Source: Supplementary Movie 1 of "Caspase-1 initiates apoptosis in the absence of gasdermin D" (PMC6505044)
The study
The authors ask how the protease caspase-1 affects cells once it is active, and how the response depends on other proteins such as gasdermin D (GSDMD). They use a drug-controlled caspase-1: mouse procaspase-1 fused to three Fv domains, which the compound AP20187 brings together, activating the enzyme without an inflammasome stimulus.

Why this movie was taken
It shows the wild-type case, with GSDMD present, for comparison with knockout lines filmed the same way. The cells are CL26-iCasp1, a Colon-26 mouse colorectal carcinoma line carrying the inducible caspase-1; the parent line expresses GSDMD but not ASC. They were treated with 50 nM AP20187 at 37 °C with Yo-Pro-1 in the medium. One panel: transmitted light in grey, Yo-Pro-1 in green. Yo-Pro-1 is a cell-impermeant dye, used here to report plasma membrane damage. The printed clock runs from 0:00 to 3:00, most likely hours:minutes (the unit is not stated). Scale bar 50 µm.

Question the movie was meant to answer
What happens to cell shape and to Yo-Pro-1 signal in GSDMD-expressing cells after caspase-1 is activated, and when, if at all, do they change?

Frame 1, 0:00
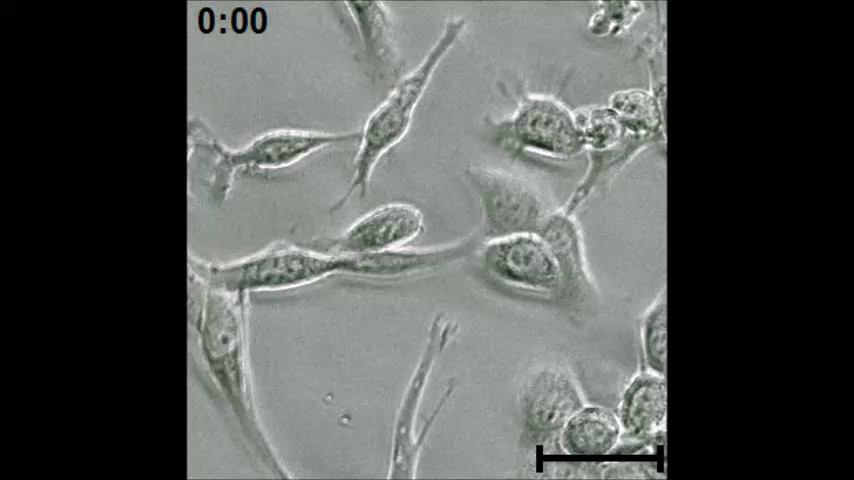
These mouse colorectal carcinoma cells carry a dormant caspase-1 that needs no inflammasome: AP20187 should pull the Fv-tagged procaspases together so that they activate one another by proximity. From other work, active caspase-1 cuts GSDMD, freeing an N-terminal fragment that oligomerises into plasma-membrane pores. Ions and water then move through, the cell swells, and the membrane usually ruptures, which is pyroptosis. Yo-Pro-1 is kept out by an intact membrane and brightens on binding nucleic acids, so nuclear signal would report that this barrier has failed. Because the parent line lacks ASC, the test isolates what caspase-1 does once switched on, here with GSDMD available.

At the start most cells still hold their barrier and their adhesions. Spindle-shaped cells keep long processes anchored to the substrate, flatter cells remain spread, several nuclei show distinct nucleoli, and no nucleus has clear Yo-Pro-1 signal. Some cells are rounder, one of them fringed by fine fibres that are probably retraction fibres or filopodia. A few lumpy, blebbed bodies beside it and near the field's edge are perhaps cells already dying; since they are present at clock zero, they cannot be safely attributed to the drug, and they too lack obvious dye.

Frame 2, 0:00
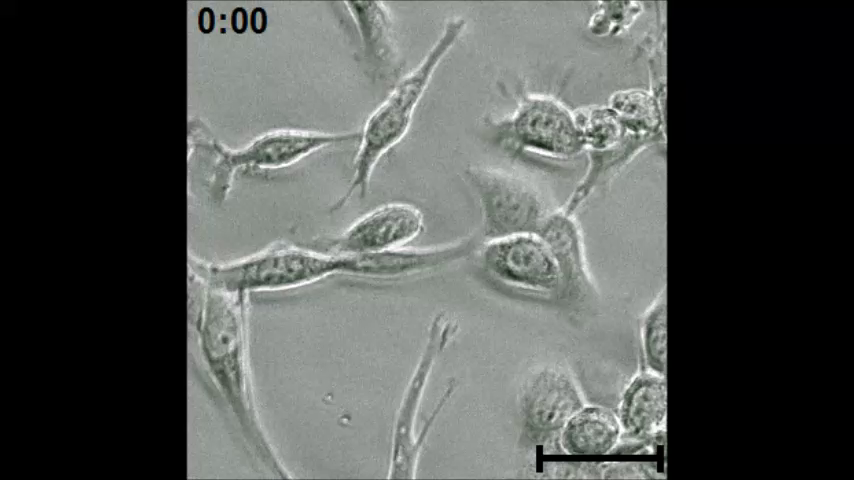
The cells have not visibly changed, and because the clock still reads 0:00 this frame adds essentially no biological time. The spindle-shaped cells keep their forked processes anchored, the oval cell resting against its elongated neighbour keeps its outline and granular interior, and no nucleus has gained Yo-Pro-1, so the plasma membranes still exclude the dye.

That intact barrier says nothing yet about whether caspase-1 is active. AP20187 has to enter the cells and bring the Fv-tagged procaspases together, and enough GSDMD must then be cleaved and assembled into pores before swelling or dye entry could show; those steps are silent in transmitted light and to Yo-Pro-1. The frame therefore serves as a second view of the baseline, against which later rounding, swelling or nuclear dye can be judged.

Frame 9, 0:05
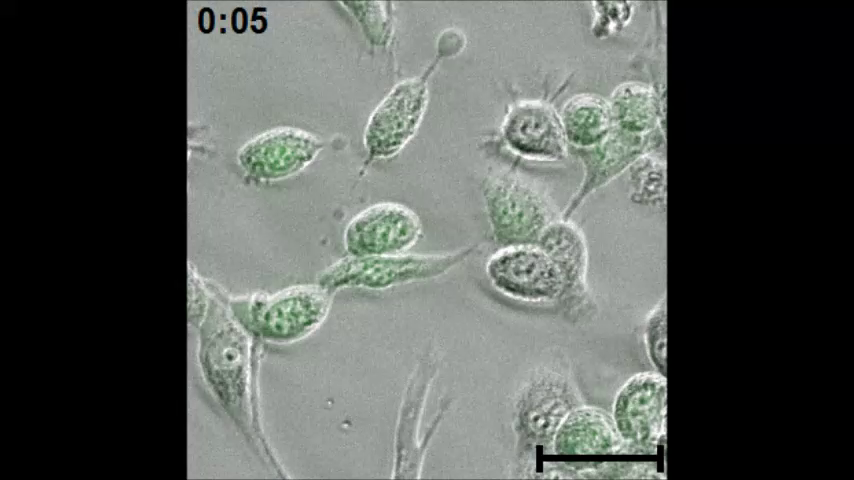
Caspase-1 has probably begun to breach plasma membranes: within five minutes, if the clock is hours:minutes, many cells take up Yo-Pro-1 while losing their shape. The spindle-shaped cells have collapsed into ovals, one leaving a thin tether capped by a balloon of membrane. That suggests adhesion and cytoskeletal tension are failing while water enters, most simply through GSDMD pores, although the wild-type movie alone cannot prove GSDMD dependence. The faint dye spans the cell bodies, probably bound to RNA as well as DNA. Since Yo-Pro-1 is small enough for GSDMD pores, its entry does not require rupture.

Cells respond unevenly. The fringed cell and an oval cell lower down remain dye-free, while the oval cell's neighbour has pulled in its edge without detectable dye, so shape change can come first. Two lumpy bodies I thought might already be dying are now smooth, rounded and dye-positive, so they probably still had intact membranes at clock zero.

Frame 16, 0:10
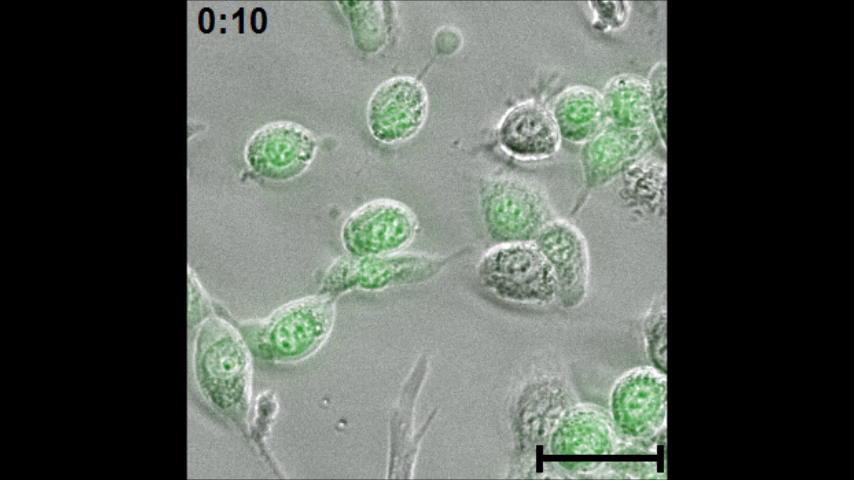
Dye keeps entering the breached cells and binding nucleic acid, so Yo-Pro-1 brightens over these five minutes and concentrates in nuclei. In the lower-left cells it picks out nucleoli, probably by binding their dense RNA. The cells swell or round further while keeping smooth outlines, which fits continued influx through small pores better than wholesale rupture, though the dye alone cannot size the opening. The tethered cell becomes nearly round and loses its lower tail, and its membrane balloon now carries faint dye, so it probably contains cytosolic RNA.

Permeabilisation is also spreading to later responders. The spindle cell at lower left gains dye in its nucleolus and cytoplasm as it shortens, and a process beside it has collapsed into a lumpy remnant. The oval cell's neighbour, which pulled in its edge first, is now dye-positive, supporting shape change before detectable entry. The oval cell itself, and the fringed cell, whose fibres are thinning, still exclude dye; perhaps they have less active caspase-1 or GSDMD.

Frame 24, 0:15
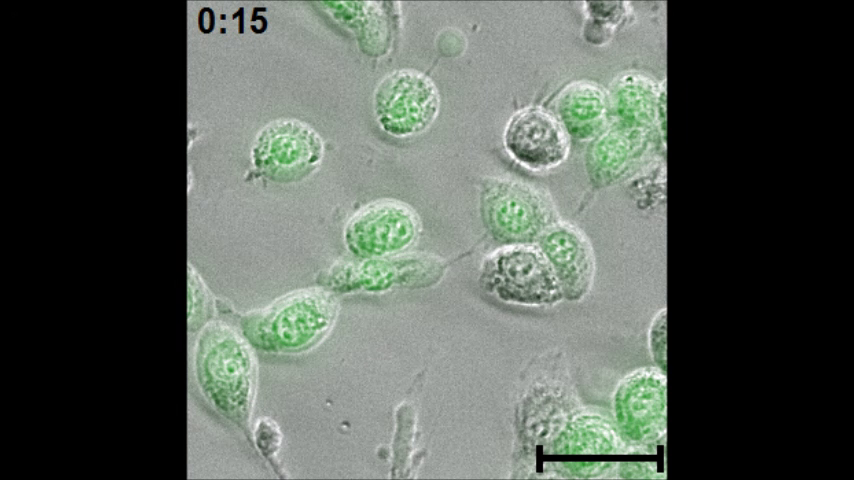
The cells already permeabilised are now failing mechanically as well: water entry and loss of cytoskeletal tension probably pull them toward spheres. The tethered cell goes from oval to nearly circular, and its membrane balloon enlarges slightly while keeping its faint dye, so its contents are still held. The elongated cell in the central cluster draws in its tail, leaving a blunt end on a thin thread. Yo-Pro-1 still accumulates in later responders, filling more of the lower-left spindle cell's nucleus and brightening in the oval cell's neighbour, so their barrier stays open.

Shape change again precedes detectable dye. The fringed cell loses most fibres on one side and rounds, and the forked process collapses into a beaded stump, yet neither shows Yo-Pro-1. The oval cell also stays dye-free, as does the lumpy remnant of the lower-left process, which retracts further from its neighbour. Early ion flux or cytoskeletal cleavage could explain this; in macrophages, ions and water enter before dyes of similar size (PMC6294780). The nuclear spots I called nucleoli may partly be chromocentres, which are prominent in mouse nuclei.

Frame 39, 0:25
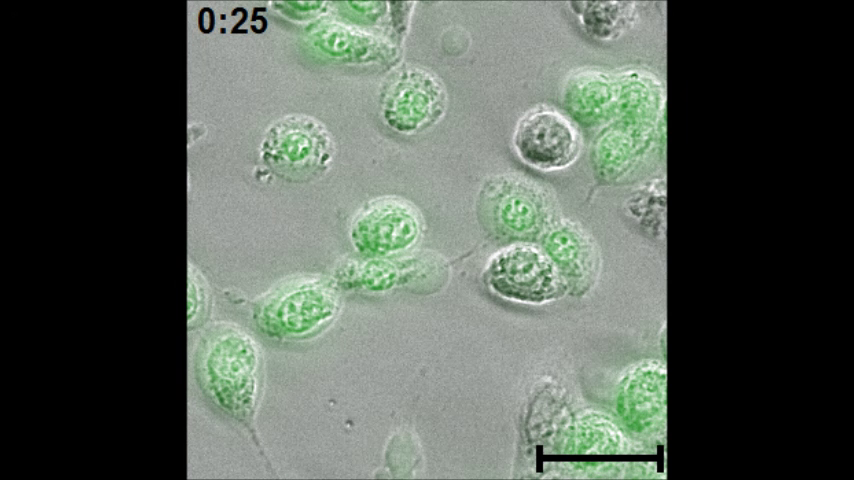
The permeabilised cells are now mostly losing control of their volume, as water entry outpaces what the weakened cortex can resist. The elongated central cell inflates its blunt end into a clear, smooth bulge, and several cells gain a pale rim of cytoplasm around a granular core. In the cell on the far left, Yo-Pro-1 fades from the cytoplasm but stays in the nucleus. Swelling probably dilutes cytoplasmic RNA, or RNA leaks out or is degraded, while chromatin stays put; bleaching alone should dim both. The tethered cell's membrane balloon loses its visible tether and now starts to pale.

The remnant of the forked process swells into a rounded body with faint dye, so it too has become permeable, again after changing shape. Other cells change shape without dye. The fringed cell loses its last fibres and the oval cell draws in its edge. The blebbed cell at the top edge smooths into a rounder body, which argues that it was not a corpse at clock zero. The ragged cell at lower right contracts its granular body, leaving a thin, faint margin spread beyond it. Slower caspase-1 activation, or pores too few to detect, could explain why their barriers still exclude Yo-Pro-1.

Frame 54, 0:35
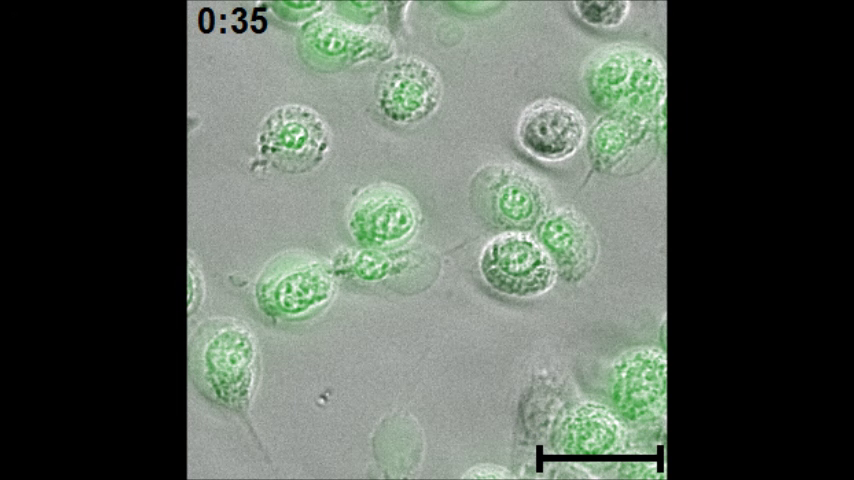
The barrier failure now reaches one of the slow responders: the oval cell, whose edge had already drawn in, gains Yo-Pro-1 in its nucleus. Its early shape change was therefore a prelude to permeabilisation, not an escape from it. Delayed caspase-1 activation or slower accumulation of GSDMD pores could explain the lag. The fringed cell, now with a paler, wider rim, and the ragged cell at lower right still exclude dye.

In the breached cells, swelling continues as membrane lifts away from the organelle-rich core. The lower cell of the right-hand cluster inflates a clear, smooth bulge while dye withdraws to its nucleus, and the elongated central cell's bulge expands and pales. Organelles probably stay held by a residual cytoskeleton while fluid fills the space beneath detached membrane. Nuclei stay compact and bright, so their chromatin is retained.

The lumpy, dye-free cell at the right edge disappears within about five minutes, probably by detaching; lysis was not seen.

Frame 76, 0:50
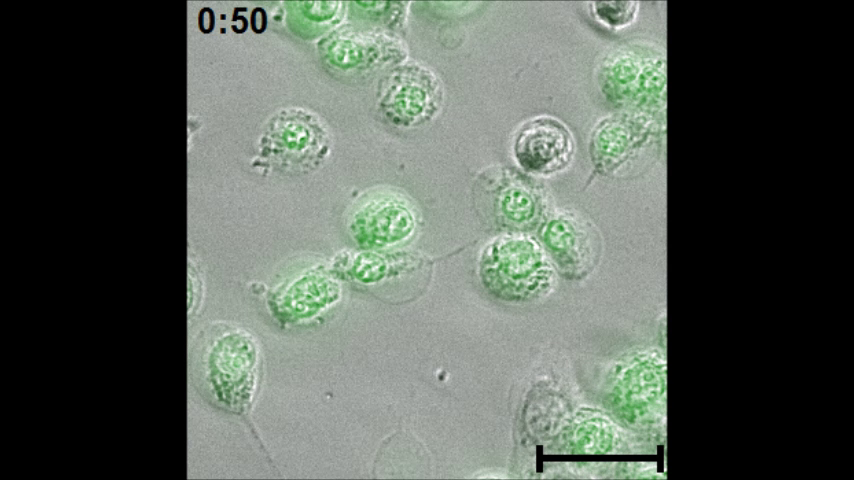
The oval cell now loses its barrier fully. Yo-Pro-1 spreads from its nucleus through its cytoplasm as its refractile rim fades, probably because water enters and solutes escape, bringing its interior closer to the medium's density. It thus repeats the course of the early responders, only later.

In cells breached earlier, retention now separates compartments. The elongated central cell's bulge becomes a clear, sharply bounded sac, while its nucleus stays bright. The faintly dye-positive body near the bottom, with no obvious nucleus, pales within about five minutes to a thin outline. Swelling may dilute its RNA, but leakage through a larger tear is also plausible; an outline cannot prove an intact membrane.

The ragged cell at lower right still shows no detectable dye. Around its granular body lies a thin, irregular margin rather than the smooth, domed sac of the breached cells, so it may be a flat cell still holding its adhesions instead of a swelling one. The fringed cell also excludes dye; it shrinks slightly, stays refractile and rearranges its interior, perhaps dying differently or merely lagging. The cell at the top edge, blebbed at first, is likewise dye-free, smooth and refractile.

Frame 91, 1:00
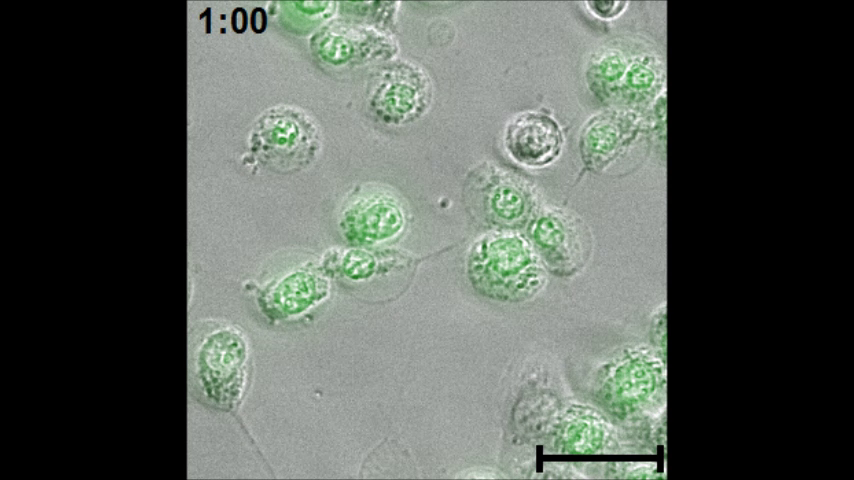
Most permeabilised cells have reached a slow plateau: their barriers stay open, but Yo-Pro-1-stained nuclei stay whole, with nucleoli or chromocentres still resolved. They are condensing slowly; the far-left cell's nucleus has narrowed from about 12 µm at 0:20 to 10 µm, and late nuclear condensation also occurs in pyroptotic macrophages (PMC6294780). In the upper-right pair, dye now stands out in two nuclei against paler cytoplasm, probably through the RNA dilution or loss suggested earlier, although settling into focus may contribute. The cell just left of the elongated central cell shows a clearer membrane bulge above its organelle-rich core, so fluid is probably still separating membrane from the cell body there.

The dye-free cells behave differently. The rounded cell at the top edge pushes out a short, dark process, the first sign that an early-retracting cell may be extending again. The fringed cell shifts relative to the cluster below, suggesting loose attachment, and by 1:00 carries small projections on its upper edge. It remains compact and refractile, without the pale swelling of its neighbours; the projections may be early blebs or remnants of its fibres. The ragged cell keeps its thin margin and still shows no dye.

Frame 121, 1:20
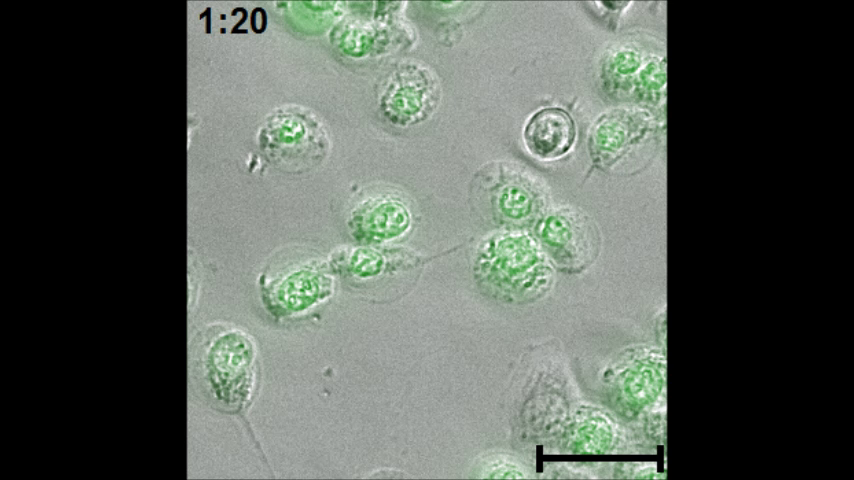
The permeabilised cells have little left to lose: without a working barrier they no longer control volume, and the remaining change is mainly cytoplasmic signal giving way to retained nuclear signal. The cell above the elongated central cell now shows a sharply outlined Yo-Pro-1-positive nucleus with resolved nucleoli or chromocentres against paler cytoplasm, following the earlier responders. Its left-hand neighbour's clear membrane dome becomes more distinct. The largest cell of the right-hand cluster loses more refractile edge, while dye remains through its cytoplasm. Nuclei stay whole, with no apoptotic-style fragmentation visible.

The dye-free cell at the top edge lengthens its process over these 20 minutes, so it probably still has working actin and a sealed membrane. The fringed cell becomes slightly smaller, smoother and more uniformly round, mostly after 1:10, and still excludes dye. That opposes the swelling around it, so it probably retains some volume control; low caspase-1 or GSDMD activity, or slow apoptosis, could explain it, although focus may contribute. Its projections now look like thin spikes, favouring fibres over the early blebs I suggested. The ragged cell also stays dye-free, and the faint edge of its thin margin changes outline, which suits a spread, perhaps living, cell.

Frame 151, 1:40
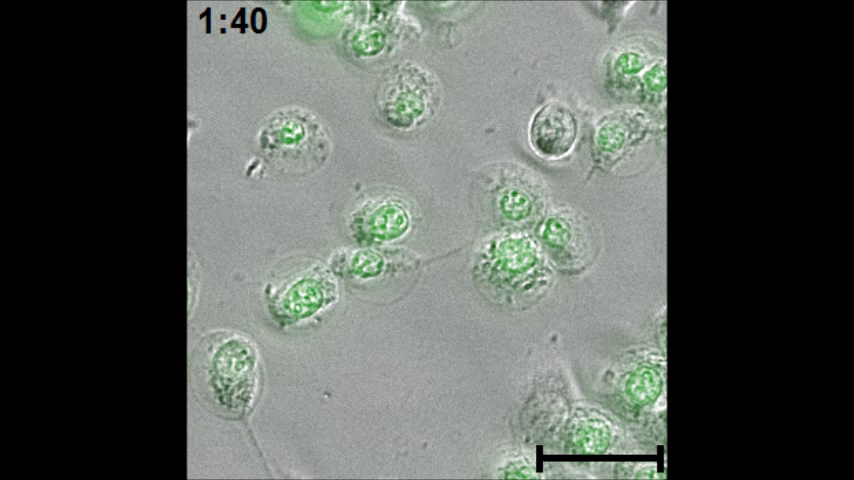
The largest cell of the right-hand cluster goes through the slow loss of cytoplasmic signal that its neighbours showed earlier. Between 1:20 and 1:35 Yo-Pro-1 thins among its coarse granules while its nucleus hardly dims. RNA is probably leaking out, being degraded or becoming diluted while chromatin stays trapped. The further drop at 1:40 hits every stained cell at once, nuclei included, so it probably reflects focus rather than new loss. Other permeabilised cells hold their swollen shapes and whole nuclei, so the rapid phase is over.

The unstained cell at the top edge broadens its process into a flat sheet as its bright rounded rim is lost, which looks like a rounded cell spreading again, although part of it lies out of view. The fringed cell is still rearranging too. It goes from round to egg-shaped, its interior grows more granular, and projections on its upper edge thicken into a tuft by 1:30 before becoming indistinct. These could be protrusions or small blebs, so my preference for fibres was too firm. It remains refractile and dye-free, favouring a retained barrier and perhaps active cortical tension, though rolling could alter its outline.

The ragged cell keeps its thin margin without dye. A leaky remnant with little accessible nucleic acid could also stay dark, but its persisting spread shape makes that less likely.

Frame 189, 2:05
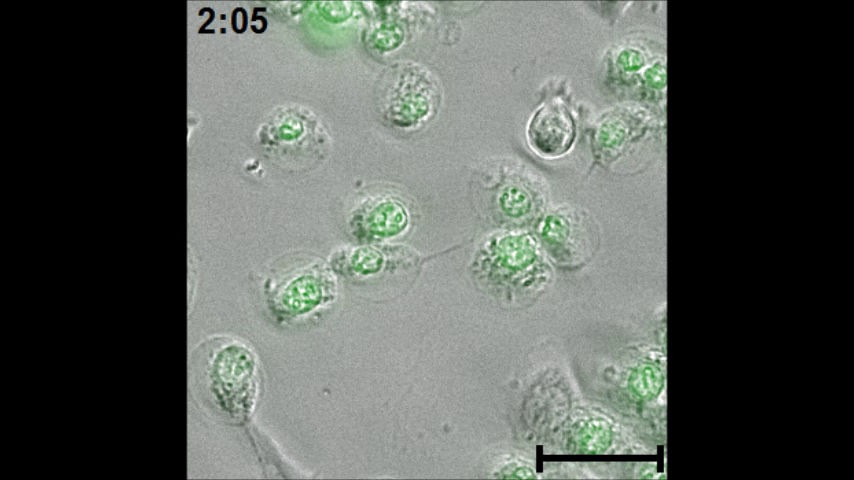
The fringed cell still behaves like a living cell. From about 1:45 its upper edge builds an irregular, ruffled protrusion that keeps changing shape and draws the body from egg-shaped toward a teardrop by 2:05. Such remodelling probably needs actin, ATP and a sealed membrane, consistent with its refractile edge and absence of Yo-Pro-1; in macrophages, ruffling stops when gasdermin pores make the membrane permeable (PMC5682879). Clustered blebs remain possible, but persistent outgrowth makes rolling or inert fibre remnants less likely. The cell may have too little active caspase-1 or GSDMD to die, or may be repairing its pores.

The permeabilised cells show no comparable activity. They stay swollen, with Yo-Pro-1 held in whole nuclei, so their collapse is essentially complete; the stained cells at the top edge slide sideways, probably passively on weak adhesions. Beside the lower-left cell's tether, a pale, dye-free sheet with a ragged edge comes into view by about 1:45 and advances along the tether to its base, probably the leading edge of a living neighbour. It comes from where the dye-free lumpy remnant withdrew earlier, so the same cell may be extending again. The ragged cell keeps its thin margin around a coarser, still dark core, with no sign of taking up dye.

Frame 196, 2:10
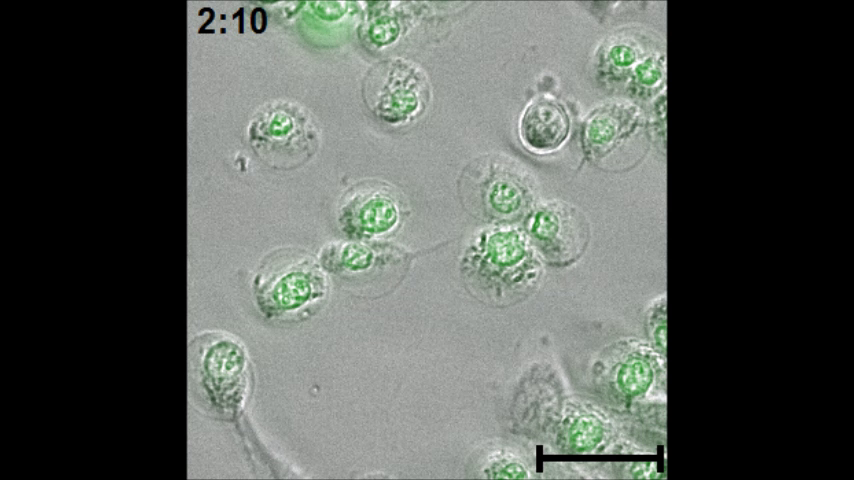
The fringed cell still keeps Yo-Pro-1 out and a refractile edge, but its outgrowth does not persist in the same form. The ruffled tuft gives way to small rounded lobes, the largest apparently separated from the body by a narrow gap, while the body loses much of its teardrop taper. Its cortex may be withdrawing a protrusion or forming blebs, perhaps even shedding membrane, as cells repairing pores are known to do; a focus change could also hide a thin connection. My earlier preference for an actin-built ruffle is therefore weaker, although a sealed, living cell still fits best.

The permeabilised cells show no clear new response. Their ballooned membranes look sharper mainly because focus shifted, revealing thin, apparently continuous envelopes around off-centre nuclei and organelles. Terminal swelling has therefore not visibly dispersed these cells, though small tears would escape notice. Nuclei remain whole and dye-positive, and the ragged cell remains dark.

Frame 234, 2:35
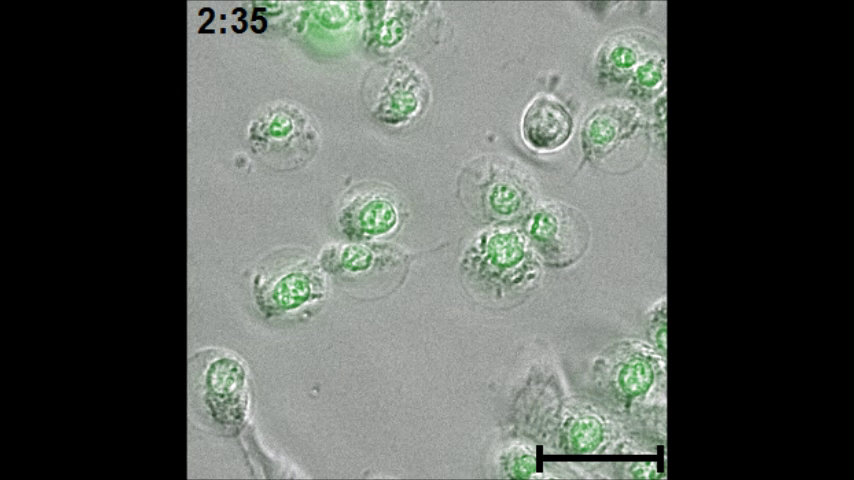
The breached cells are now passive bodies: Yo-Pro-1 stays in whole nuclei, ballooned membranes keep their size, and no new cell takes up dye. Some still move, probably because outside forces act on weak adhesions. The tethered lower-left cell slides several micrometres toward its tether without obvious reshaping, so the tether may be recoiling, or a living neighbour's process may be pulling on it. A stained cell at the bottom edge also shifts toward the ragged cell.

The ragged cell's core looks streakier but does not shrink, and its thin, faint margin is still spread beyond it. A collapsing remnant should lose that spread, so a flat cell that kept its barrier fits better, although its missing dye alone cannot prove it.

The fringed cell continues to exclude dye and stay refractile while it reshapes: its upper edge tapers again toward short, finger-like lobes, and its interior contents rearrange. The gap I noted at 2:10 is no longer clear, which weakens the case for shed membrane. Active cortical remodelling behind a sealed membrane remains the best reading, but cannot exclude slow, non-lytic death.

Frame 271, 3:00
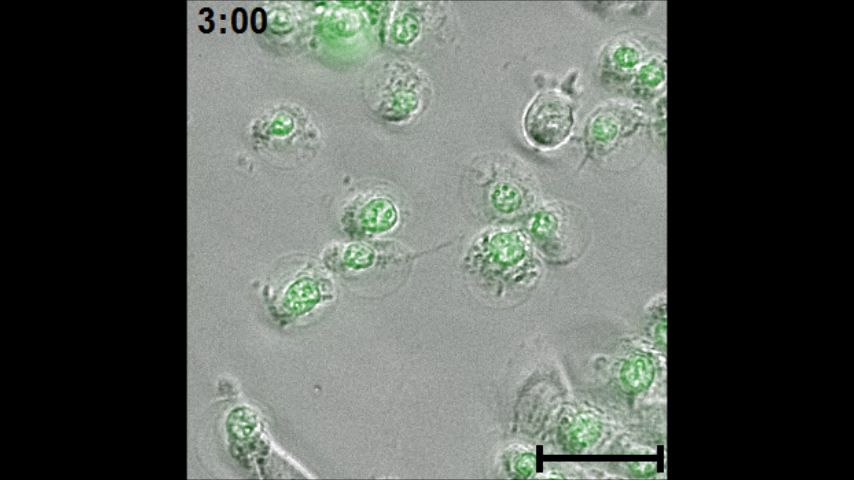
The permeabilised cells remain inert: no new nucleus takes up Yo-Pro-1, and stained nuclei stay whole within their ballooned bodies. The fainter envelopes probably reflect focus. The tethered lower-left cell is carried about 20 µm toward the dye-free sheet attached at its base, whose free edge straightens into a taut, bright margin while the sheet behind it stays broad. Such sustained movement favours traction from a living neighbour over the elastic recoil I suggested, though no neighbour's body is visible. As the cell moves away, a lumpy, dye-free fragment emerges at its trailing edge and is left behind, perhaps torn cytoplasm or attached debris.

The fringed cell still excludes dye as it becomes more oval and its outgrowths thicken into dark, finger-like lobes. Active cortical remodelling remains likeliest, but its survival is unproven.

Overall, caspase-1 activation is followed within minutes by rounding, swelling and dye entry in most cells, with a delayed minority and a few cells that never visibly stain. This fits GSDMD-driven pyroptosis, but its GSDMD dependence needs the knockout comparison.

